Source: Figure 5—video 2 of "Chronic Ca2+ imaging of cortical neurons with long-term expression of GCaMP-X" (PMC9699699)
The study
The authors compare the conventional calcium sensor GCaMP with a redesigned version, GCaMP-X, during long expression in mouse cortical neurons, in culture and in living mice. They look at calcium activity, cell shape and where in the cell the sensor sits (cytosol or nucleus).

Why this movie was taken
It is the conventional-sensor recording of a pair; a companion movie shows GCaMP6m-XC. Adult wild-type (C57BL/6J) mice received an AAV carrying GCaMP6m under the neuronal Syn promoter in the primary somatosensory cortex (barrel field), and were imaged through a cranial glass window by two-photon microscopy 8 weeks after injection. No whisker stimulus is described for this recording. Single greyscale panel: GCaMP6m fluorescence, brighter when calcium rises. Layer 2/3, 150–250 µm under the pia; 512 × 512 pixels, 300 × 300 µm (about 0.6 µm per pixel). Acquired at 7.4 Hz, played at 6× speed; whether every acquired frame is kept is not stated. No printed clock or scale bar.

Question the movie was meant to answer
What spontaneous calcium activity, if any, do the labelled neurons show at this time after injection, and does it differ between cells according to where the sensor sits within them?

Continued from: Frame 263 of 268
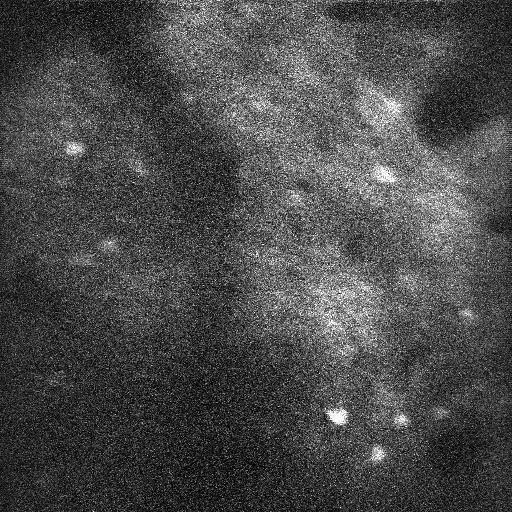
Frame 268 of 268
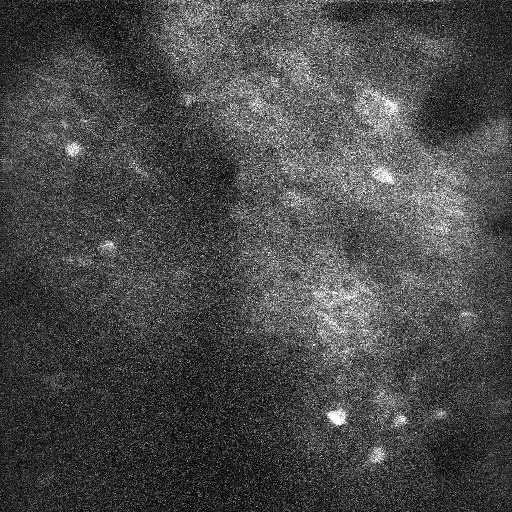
The local network ends the recording without another clear shared calcium rise. Over the last 0.7 s (if every acquired frame is kept), the dense central patch regains fine threads but little overall signal. The filled soma across the vascular band becomes compact again in the same interval, so tissue returning to focus explains much of this.

The dimmer soma below it strengthens briefly, while its neighbour shows a rim around a darker centre, then blurs. The central ring-like cell also sharpens and fades. These rims suggest cytosolic sensor; their brief appearance is not good evidence of spikes.

The elongated soma stays well above its dim level to the end but does not regain its full brightness, even as other cells sharpen. It may be starting to clear calcium, or may sit slightly out of focus, and the recording stops before that is settled. Prolonged firing and impaired clearance therefore remain unseparated. The tapered cell was never seen to leave near-saturation. The filled cells thus show slow or unresolved signals, but without confirmed sensor location or baseline, nuclear GCaMP cannot be named as the cause.

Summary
Barrel-cortex neurons admit calcium through voltage-gated channels when they spike, and pumps then clear it. Over about 36 s (times assume every acquired frame is kept), this sparsely labelled layer 2/3 network showed real but mostly brief activity, mixed with tissue movement. The signal was highest at the start and fell during the first 2 s. The elongated soma held a high signal from about 5 to 14 s, stayed dim until about 23 s and rose again at about 24 s. That second rise sagged, recovered, and ended about halfway down. The tapered soma stayed near saturation throughout.

The cleanest event came near 12.6 s, when a set of branches spanning about 135 µm lit up in one frame around a single body and faded by half in about 0.3 s. The neuropil brightened repeatedly, by about 20–30% near 12 s and 27–28 s, while vessel interiors barely changed. The second of these followed a branched dendrite by one frame. Several smaller rises and falls coincide with movement and are less secure.

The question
The movie answers this partly. Labelled neurons do show spontaneous signals: the branched cell (frame 93), the upper soma (frames 167–176), the far-edge soma (frame 233), a dendrite (frames 202–209) and slow rises in the elongated filled soma (dim at frame 155, bright at 205). The tapered filled soma shows no visible transient in any frame, but saturation could hide one.

The comparison by sensor location is not settled. Filled somata look mostly bright or slow, while cells with a visible rim (frames 205, 233 and 257–263) change faster, though some also move in and out of focus. The upper soma looks filled at its peak yet fades in about a second, so filled does not always mean slow. In the companion GCaMP6m-XC recording, many ring-shaped somata rise within a few frames and return to baseline over 1–3 s. That field differs in animal, time point and display, so it is a guide and not a measured comparison. Without a nuclear marker, sensor level or baseline, filling cannot be equated with nuclear GCaMP.

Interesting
The elongated soma shows one plateau of about 9 s and a second, uneven rise of at least 12 s. This could mean prolonged firing or poor calcium clearance; I am confident in the first, less so in the shape of the second, and unsure of the cause. Cell-attached recording during imaging, with a nuclear marker and a calcium-insensitive reference dye, would separate these.

At frame 93 a whole branch set brightens at once while its surroundings do not, and at frame 202 a dendrite at least 80 µm long lights up one frame before the neuropil. I am confident these are calcium signals, because they rise in one frame and fade over several. They could be back-propagating spikes or dendritic spikes. Fast volumetric imaging with dendritic recording, or local NMDA-receptor block, would test this.

The tapered cell's partner is near saturation at frame 1, leaves it by about frame 12, and stays lower with fluctuations to the end. It may be leaving a high-calcium state while its neighbour does not. Confidence is low, because drift or bleaching could contribute. Longer recordings at lower gain, with focus correction and a reference fluorophore, would show whether calcium falls.

